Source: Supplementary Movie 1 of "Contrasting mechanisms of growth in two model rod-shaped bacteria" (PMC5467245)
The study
The authors film fluorescently tagged MreB, an actin-like protein linked to the machinery that builds the sidewall, in Bacillus subtilis and Escherichia coli. They use it as a proxy for cell wall synthesis and ask how cells adjust to media that support different growth rates.

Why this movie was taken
It is an example of the steady-state recordings used for detecting and tracking MreB assemblies. Live, exponentially growing B. subtilis carry GFP-MreB as the only mreB copy, at its native locus. Left panel: rich LB medium; right panel: poor S medium; both at 37 °C, on agarose pads. Greyscale TIRF microscopy shows GFP-MreB at or near the membrane on the side of the cell facing the coverslip. Exposure 100 ms, one frame per second for about 2 min; the clock reads min:s. The last frame (02:01) is a maximum intensity projection of the movie, not a time point. No scale bar; the final pixel size at acquisition was 64 nm, but whether the movie was resized is not stated.

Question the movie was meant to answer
How is GFP-MreB distributed, and how does it behave over time, in cells growing in each medium?

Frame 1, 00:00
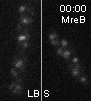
In a rod-shaped *B. subtilis* cell, the sidewall holds turgor pressure and must be enlarged without losing its width. MreB polymerises into short filaments on the inner face of the membrane and associates with the elongation machinery: RodA, which polymerises glycan strands, a class B penicillin-binding protein, which attaches them to the existing wall, and regulatory proteins such as MreC, MreD and RodZ. Class A penicillin-binding proteins also build sidewall but are counted separately from this machine [PMC11208587]. In earlier work, many MreB assemblies moved around the cell circumference, and this movement depended on wall synthesis, so synthesis appears to drive it. A cell growing faster could therefore use more machines, run each one faster or keep more of them active; comparing LB with S medium probes these options.

At this instant, GFP-MreB in both media is gathered into separate patches along the rod, with weak signal between them, rather than forming a continuous helix or an even coat. The LB cells' brightest assembly is elongated roughly across the long axis, as expected for a filament lying around the circumference. In S, patches alternate between the two flanks of the rod. Both media show several assemblies of uneven brightness, probably reflecting different amounts of MreB or distance from the coverslip. Septa are not visible, so patches cannot be assigned to individual cells, and one frame cannot show which assemblies move.

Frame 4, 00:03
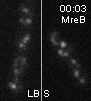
Neighbouring MreB assemblies in LB are now travelling around the circumference independently. The brightest one and the faint one beside it cross the rod in opposite directions over these 3 s, which rules out rolling or drift of the whole cell as the cause and argues against one rigid helix turning as a unit. In other studies peptidoglycan insertion drives such motion, so each assembly is probably carried along by its own synthesis machinery.

Farther along the chain, another LB assembly moves toward one flank while a second signal appears on the opposite flank at nearly the same level. It may have come around the curved wall into the TIRF field or newly formed. At the far end, diffuse signal condenses into a bright patch.

In S, several patches also shift across the axis, but by a smaller distance, and most keep their places. That hints at slower movement, though a few patches over 3 s cannot establish a difference.

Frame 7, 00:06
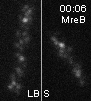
In LB, two neighbouring MreB assemblies now converge from opposite flanks. They pass through a short transverse band and within about 2 s give one bright patch near the cell midline, which stays there for the last second. Their signals may simply overlap below the optical resolution as each follows its own circumferential track, so this need not be fusion. Farther along, the oblique assembly fades into faint patches, while diffuse signal from both flanks condenses into a spot. At the far end, the bright patch resolves into separate foci as new signal appears on the opposite flank. Filaments probably both move around the curved wall through the TIRF field and assemble or disassemble; uniform bleaching could not brighten some as others dim.

In S, the brightest assembly persists with only a small shift, but several neighbours dim or disperse. The poor-medium population is therefore less stationary than the previous interval suggested, and a speed difference remains unproven.

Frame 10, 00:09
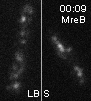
In LB, the two MreB assemblies that had met near the midline briefly show as separate units again. Their shared patch resolves into two foci within a second, blurs into a transverse band, then leaves one bright focus still close to the midline while its partner is no longer resolved. This favours optical overlap of separate assemblies at first, though the partner may have moved on, dimmed or merged. The remaining focus has hardly shifted since 00:05, so LB cells also hold a nearly stationary assembly. Farther along, one bright assembly disperses. At the far end, one assembly runs out to its flank and fades while another enters from the opposite flank on the same heading and brightens, so successive machines use nearly the same stretch of wall.

In S, the dominant assembly persists but stretches roughly along the cell axis. A single circumferential filament would not lie that way, so this is probably two unresolved neighbours. Beside it, a flank focus brightens steadily and becomes joined by weak transverse signal, as expected if MreB enters from the curved sidewall or polymerises there. Poor-medium cells therefore also keep remodelling their MreB.

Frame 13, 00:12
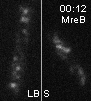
Neighbouring MreB assemblies in LB keep moving across the rod on separate tracks. At the far end, the brightest one advances toward one flank in successive frames, while its neighbour moves from the opposite flank to near the midline. These two share a direction, unlike the earlier pair, consistent with each machine's direction being set individually. At the other end, the lone bright focus widens into a short transverse band as diffuse signal beside it condenses into a spot. The band could be a circumferential filament or two overlapping assemblies. One weaker mid-chain focus fades from the TIRF field.

In S, the axially stretched patch gives way to an oblique band reaching the brightening flank focus. Its change of shape within 3 s supports several unresolved assemblies rather than one stable axial filament. Farther along, a compact assembly disperses into weaker signal along one flank. MreB therefore redistributes on a scale of seconds in both media, but the machines do not seem equally fast: the clear LB crossings so far run at about 50–80 nm/s and the few in S at about 30–50 nm/s, taking the acquisition pixel size, which gives plausible rod widths in both panels. So few S tracks leave this a lead rather than a result.

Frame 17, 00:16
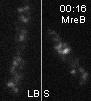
In LB, individual MreB assemblies keep crossing the rod. The assembly at one end, which had entered from the opposite flank, goes on from the midline to the far flank in these 4 s, making its whole crossing take about 7 s at roughly 80 nm/s. New signal then appears behind it, giving a two-part transverse band. At the far end, the brightest assembly advances toward its flank at a nearly steady pace, brightest near the midline at about 00:13 and dimming after it. That is what an assembly leaving the TIRF field along the curving wall should do, though some disassembly is possible. Signal strengthens on the opposite flank beside it. Mid-chain, a compact focus builds from diffuse signal in about 2 s, too suddenly to tell arrival from polymerisation.

In S, the oblique band resolves into two foci, directly supporting several assemblies rather than one filament. Its flank focus stays nearly fixed and brightens, while its partner reshapes into an arc. Farther along, another focus condenses from weak signal with little lateral movement. Some poor-medium assemblies therefore gain or lose signal without clear travel, but paused, slow and unresolved assemblies cannot yet be distinguished.

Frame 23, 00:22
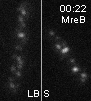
Assemblies in poor medium are now clearly travelling around the circumference. The focus that had condensed on one flank in S, apparently without travel, moves smoothly across the rod toward the midline over 6 s, brightening as it goes. That fits a machine being carried from the curved sidewall deeper into the TIRF field, although added MreB could contribute. Beside it, a faint focus emerges and drifts mainly the opposite way, so neighbours in S also choose direction independently and whole-cell drift cannot explain both. The bright pair hardly moves, but its connecting arc clears to leave two compact units. S cells therefore contain both travelling and nearly stationary assemblies.

In LB, the bright far-end flank assembly vanishes within about 2 s, consistent with its predicted passage around the wall, though disassembly would look similar. Mid-chain, signals from two flanks join in a transverse band and then one bright spot, another probable track crossing. The leading-end pair disperses before a new focus appears there.

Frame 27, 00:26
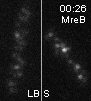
Poor-medium cells are running neighbouring circumferential tracks in opposite directions. In S, the assembly that had reached the midline keeps going toward the far flank, dimming as it passes. It has held one heading for about 10 s at roughly 40 nm/s, as expected of a machine steadily inserting wall rather than a filament diffusing. The assemblies on either side of it move the opposite way: the faint one continues its drift, and the one near the chain end crosses toward the other flank and loses its companion signal. Meanwhile the brightest S assembly shortens from a transverse band to a compact focus without much travel, probably because one part dims or two units overlap.

In LB, the bright mid-chain spot travels to one flank, covering a projected distance similar to the two quicker S movers if the panels share a scale. The ranges therefore overlap, so some poor-medium machines are not slow. Even so, most clear LB crossings so far run near 60 nm/s and most in S at 30–50 nm/s, which keeps the early hint of slower movement in S alive. Farther along, a transverse LB band condenses into a focus within a second, while end foci disperse.

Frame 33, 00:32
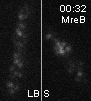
Poor-medium cells are turning over the assemblies visible at this surface, largely through movement around the circumference. Toward the S chain end, two foci head for opposite flanks and fade over about 5 s, as if rounding the wall, though disassembly would look similar. Between them, a faint signal emerges near one flank and moves steadily inward while brightening, so the remaining focus is a new arrival rather than either earlier one.

The brightest S assembly widens across the axis, then resolves into two foci that separate toward opposite flanks. This favours the overlap explanation for its earlier compact shape, and its apparent stillness may partly have hidden machines with opposite headings. Several patches crowd beside it, too close to track.

In LB, the mid-chain flank focus disperses while signal near the opposite flank probably moves to the midline. Farther along, another focus drifts toward a flank. The new S arrival moves at about 50 nm/s, close to the LB pace and among the quickest in S. Taken over the first half-minute, though, the usual crossing is roughly twice as fast in LB as in S, so a quick S track looks like the upper end of a slower population.

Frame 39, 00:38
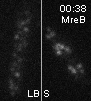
Poor-medium cells are bringing new MreB into view from both sides of the rod. Near the S chain end, the focus that had arrived near the midline drifts toward one flank and fades, while faint signals on both flanks brighten with little travel and sharpen into compact patches by 00:38. Dimming beside brightening argues against this region simply settling closer to the coverslip; MreB is probably arriving around the curved wall, polymerising there, or both. The patches stretch partly along the axis, so each probably contains unresolved neighbours. At the other end, a focus extends across the rod into a short transverse band, and the central cluster opens as one unit shifts toward its flank, again favouring several independent machines.

In LB, one assembly stays almost fixed near the midline for about 5 s while others disperse, so near-stationary assemblies are not peculiar to poor medium. Farther along, a compact signal separates into foci on opposite flanks within 2 s, probably another crossing.

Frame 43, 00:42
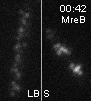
Poor-medium cells are running several independent tracks inward from opposite sides of the same short stretch of sidewall. Near the S chain end, the two flank patches resolve by 00:40 into four foci, two per flank, confirming that each patch held unresolved neighbours. One focus from each side then reaches the midline, and the two form a transverse band at 00:41 and a much brighter patch at 00:42, while the outer two edge inward more slowly. Opposed motion again excludes rolling. The brightening probably comes from overlapping signals and deeper entry into the TIRF field, though added MreB is possible. The central S cluster reshapes with little net travel, while the weak assemblies at the other end fade.

In LB, the near-stationary focus holds its place through 00:40, then edges from beside the midline toward the nearer flank and loses about a quarter of its brightness by 00:42. A paused assembly may be resuming travel and starting to leave the TIRF field, although loss of MreB would also dim it. Elsewhere in LB, weak foci gather near the midline, too faint to trace individually.

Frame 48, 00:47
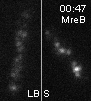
Poor-medium cells continue the opposed tracks seen near the S chain end. The two outer assemblies there, which had been edging inward from opposite flanks, have now crossed much of the rod in opposite directions at roughly 40 nm/s, with little shift along the axis. Over the same 5 s, the bright patch between them shortens from a transverse band to a compact focus. Its two contributing assemblies are not yet seen to separate, so they may still overlap or may have stalled. Either way, moving and nearly stationary MreB sit side by side, so a machine's movement appears to be set locally rather than by the cell as a whole.

The central S cluster opens into three foci that largely hold their places, while a fourth, on one flank, fades or merges inward.

In LB, a mid-chain assembly runs from one flank past the midline within the same 5 s, a projected pace about twice that of the S pair if the panels share a scale. It is briefly part of a band with a neighbour, which then resolves into two foci. One end focus disperses, and at the other end signal moves inward from its flank to the midline. The brightest LB foci are dimmer than at the start, probably partly from bleaching.

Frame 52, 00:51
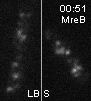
Poor-medium machines that had overlapped near the S chain end now separate. The compact patch widens across the rod, lengthens into a transverse band and by 00:51 resolves into unequal foci nearer opposite flanks. That favours overlap over stalling, although a pair that crossed looks the same as one that turned back. Of the assemblies beside it, one fades near its flank. In the central S cluster, the middle focus spreads into a broad patch while its flank neighbour brightens almost in place, so travel and local redistribution continue together.

In LB, two neighbouring assemblies run steadily opposite ways: one moves inward from its flank and brightens, while the end one reaches the flank. A third focus condenses between diffuse signals within a second. Farther along, a compact patch becomes an oblique pair, probably two units on adjacent tracks. This recovery of bright foci shows that part of the earlier LB dimming was temporary, through dispersal or exit from the TIRF field, on top of a gradual loss that probably reflects bleaching.

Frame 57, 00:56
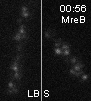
Poor-medium cells are now running several neighbouring machines the same way around the circumference. Near the S chain end, both foci of the separated pair shift toward one flank; the leading one dims there as the other nears the midline. A crossing alone would have sent them apart, so one has turned back or been replaced by a newcomer. Reversal is plausible: in single-molecule work, about half of *B. subtilis* runs ended in reversal or pausing, probably because wall-building enzymes pull a filament both ways [PMC11208587]. Closer to the pole, MreB enters a previously dark stretch near the opposite flank and drifts inward while steadily brightening, as expected of an assembly rounding the wall, though added subunits could contribute. Rolling of this segment alone could look similar, but its earlier opposed tracks make that unlikely. In the central cluster, the broad patch splits: one part sharpens on one flank while weaker signal moves toward the other.

In LB, one end focus disperses as its neighbour crosses to that flank, covering at least twice the S pair's projected distance if scales match. Some S movers have kept pace with LB, but most crossings seen so far are slower in S, so this pair fits a real difference in machine speed.

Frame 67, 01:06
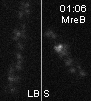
Poor-medium cells are now gathering MreB at one stretch of sidewall while the neighbouring stretch loses its compact assemblies. In the central S cluster, four foci draw together, slowly at first. By 01:04 the flank focus has spread toward the midline, and by 01:06 most signal lies in a short, bright transverse band, while the focus nearest the neighbouring assemblies fades close to the midline. Overlap of inward-moving machines probably explains much of the brightening, though polymerisation could contribute.

Toward the S chain end, three assemblies lie near the midline until about 01:01. Two then drift on toward the same flank, dimming and blurring, and weak foci mark that flank by 01:05, so passage around the wall explains most of their loss. The endmost one dims with little travel, which fits disassembly or detachment better, although it already lies slightly off the midline. At the other end, a focus crosses slowly inward, brightens by 01:03, then spreads.

In LB, crossings continue although signal is weaker. A mid-chain focus enters from a flank, passes the midline at about 00:58 and fades beyond it, and its neighbour then runs the opposite way, each at about 70 nm/s. Farther along, a broad bright patch stays near the midline from about 00:57, so fast and nearly stationary MreB again coexist.

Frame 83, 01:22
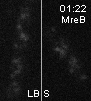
Poor-medium cells are now dispersing the MreB they had gathered. The central S cluster tightens from a transverse band into one compact patch by 01:09 and holds until about 01:11. It then opens across the rod at 01:14, forms a ring of weaker foci by 01:17, and leaves a flank focus and an arc toward the other side by 01:19. This supports the overlap explanation: several machines crowded together briefly, then followed separate tracks. Overall dimming by 01:22 probably adds exit from the TIRF field, disassembly and some bleaching.

The neighbouring stretch, depleted earlier, regains a close pair at 01:14 that becomes a compact band, then spreads along the axis by 01:22. At the chain end, foci fade by about 01:14 and one weak focus returns by 01:22, so local loss is temporary.

In LB, circumferential tracks stay brisk. Two foci sharpen by 01:09; the mid-chain one is itself a crosser, entering from one flank, passing the midline at about 01:11 and fading near the other flank by 01:14, at roughly 75 nm/s. New foci appear nearby at 01:17, and several other LB tracks in this interval run at about 45–65 nm/s, so fresh machines keep entering the field despite gradual bleaching.

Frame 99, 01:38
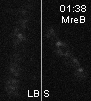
Poor-medium cells are still carrying single machines around the circumference more than a minute into recording. In the stretch next to the S chain end, a weak flank focus sharpens by 01:25, starts inward at about 01:27, is brightest near the midline at 01:30, then goes on toward the other flank and blurs by 01:35. It keeps one heading at about 35 nm/s with little shift along the axis. Being brightest near the midline is expected of an assembly entering and leaving the TIRF field, though its late blurring could also be disassembly.

In the central S cluster, a focus appears on the flank opposite the older one by 01:25 and brightens as it drifts slowly inward. The older one also moves inward until 01:27, then stretches along the axis and fades. By 01:38 one compact focus and a weak arc remain. At the chain end, signal comes and goes before a focus condenses after 01:35.

In LB, many foci sharpen and disperse within a few seconds, but not all are lost to view. The one distinct at 01:38 can be followed back to a flank at about 01:33, and it moves inward at roughly 65 nm/s, nearly twice the S mover's pace. Weak signal hides the fate of the others.

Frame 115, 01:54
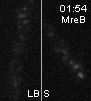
Poor-medium cells are again running opposed tracks through neighbouring bands of sidewall. Near the S chain end, the focus that condensed after 01:35 moves steadily across the rod at about 40 nm/s, brightest near the midline at about 01:41, and fades at the far flank by 01:49. A faint neighbour, about 0.4 µm away along the axis, edges inward from that flank from 01:43 on the opposite heading. The compact patch of 01:49 is this neighbour approaching the midline, so the two pass side by side rather than overlap. By 01:54 it has passed the midline, and another focus has appeared alongside. Closer to the pole, new MreB appears by 01:46 and brightens with little further travel, so either entry around the wall or local polymerisation could explain it. The central S cluster meanwhile loses its compact foci and keeps only weak arcs.

In LB, two bright neighbours at 01:49 shift in opposite directions by 01:51, and a weak focus at 01:54 fits one continuing. Over about 5 s that one goes from its flank to the midline at 60–80 nm/s, against 35–40 nm/s for the S pair, again the faster pace in rich medium. Weak LB foci reappear toward one end.

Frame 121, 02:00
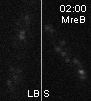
LB cells are still running continuous circumferential tracks at the end of the recording. The weak assembly that reappeared toward one LB end crosses steadily to a flank over the full 6 s, at about 65 nm/s, while one near the other end drifts to the opposite flank and dims. The mid-chain LB focus between them hardly moves but sharpens by 01:58, and a second focus adjoins it along the axis by 02:00, so moving and near-stationary MreB coexist in rich medium too.

In S, a focus near the chain end also moves one way across the rod, covering about two-thirds of the end LB assembly's projected distance if scales match. One pair of tracks would prove little, but it agrees with the whole recording, in which clear crossings are about twice as fast in LB as in S. Its banded neighbour shifts toward the same flank and fades. The bright patch nearer the pole stretches along the axis, then leaves unequal foci, probably unresolved neighbours. The central cluster regains compact foci with little travel, so its earlier loss was temporary, through arrival or polymerisation.

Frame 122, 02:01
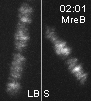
This frame sums up where MreB went rather than showing a sudden gain: over two minutes, assemblies in both media covered most of the sidewall facing the coverslip. The projection keeps each point's brightest moment, and scattered foci fill in to broad rods with fine, mostly transverse streaks, clearest in LB. This supports many circumferential tracks spread along the cylinder, which would distribute new wall if each track marks synthesis.

Coverage is uneven. In S, the chain-end peak records the overlap that formed at 00:42 and lasted until about 00:50. The central peak comes mostly from bright, slow or stationary assemblies of the first half-minute and only slightly from the crowding around 01:09. These peaks therefore mark overlap and long dwell, not necessarily favoured synthesis sites, and bleaching, probably behind much of the signal's fall to about a third, weights the projection toward early frames. LB has broader coverage with fewer strong peaks, but the projection discards speed, direction and number of passes.

Dim gaps divide both chains, probably at cell boundaries or division sites. The central and chain-end stretches in S, which I compared at 01:06 as neighbouring sidewall, therefore probably belong to different cells.

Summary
In *B. subtilis*, MreB filaments sit under the membrane with sidewall-building enzymes; earlier work showed that wall synthesis drives their circumferential movement. In both media, GFP-MreB formed separate patches from 00:00, with no continuous helix. LB assemblies crossed the rod in opposite directions by 00:03, excluding whole-cell rolling and arguing against one rigid turning structure. S assemblies clearly travelled by 00:22, one keeping its heading for about 10 s. Crossings were usually about twice as fast in LB.

Assemblies also converged and separated, as in LB at 00:06–00:07 and S at 00:42–00:51, probably by optical overlap. Some stayed nearly still beside moving ones in both media; others appeared or faded within seconds, through passage around the wall, assembly or disassembly. The central S cluster crowded into one patch around 01:09 and dispersed by 01:19. Movement continued to 02:00. The 02:01 projection shows that these visits together covered most of the imaged sidewall, probably spreading wall insertion along the rod.

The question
The movie answers most of this for the cells shown. Distribution is clear: discrete, uneven patches in both media (00:00, 00:16), whose accumulated positions nearly fill the sidewall, with transverse streaks (02:01). Behaviour is also clear: assemblies move mostly across the axis, in either direction and independently (LB 00:03, 00:51; S 00:22–00:26, 00:47), alongside near-stationary ones.

Speed differs. Over the whole recording, clear crossings had a median of about 56 nm/s in LB (44 tracks) and 28 nm/s in S (17 tracks), taking the 64 nm acquisition pixel, which gives plausible rod widths. The ranges overlap, and some S movers kept pace with LB (00:26, 00:32). Companion recordings of the related protein Mbl in the same media, and of GFP-MreB in CH and M9SE, also show the faster tracks in the richer medium. This agrees with published work in which MreB speed in *B. subtilis* rises with growth rate, suggesting that cells run each machine faster [PMC6355991]. One chain per medium cannot settle density or active fraction, and wall synthesis itself was not imaged.

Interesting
First, nearly stationary assemblies sit beside moving ones in both media (LB 00:05–00:13 and 00:35–00:40; S 00:14–00:28). They may be paused machines, as seen in single-molecule work [PMC11208587], or spare MreB waiting for partners [PMC6355991]. Confidence in their presence is high, in either cause low. Imaging MreB alongside single-molecule RodA or PBP2A could test this.

Second, opposed S assemblies overlapped near the chain end, and by 00:56 both resulting foci shifted the same way. One may have reversed, or a newcomer replaced it. Reversals are common in *B. subtilis* [PMC11208587], but confidence in one here is low to moderate. Sparse labelling with super-resolution TIRF could distinguish passing, reversal and replacement.

Third, dim gaps in the projection (02:01) divide both chains, the clearest near mid-chain. MreB tracks may avoid division sites or new poles, or the envelope may curve out of the TIRF field there. Confidence in gaps is high, in exclusion low. Imaging MreB with FtsZ, a membrane dye and fluorescent D-amino acids would help.

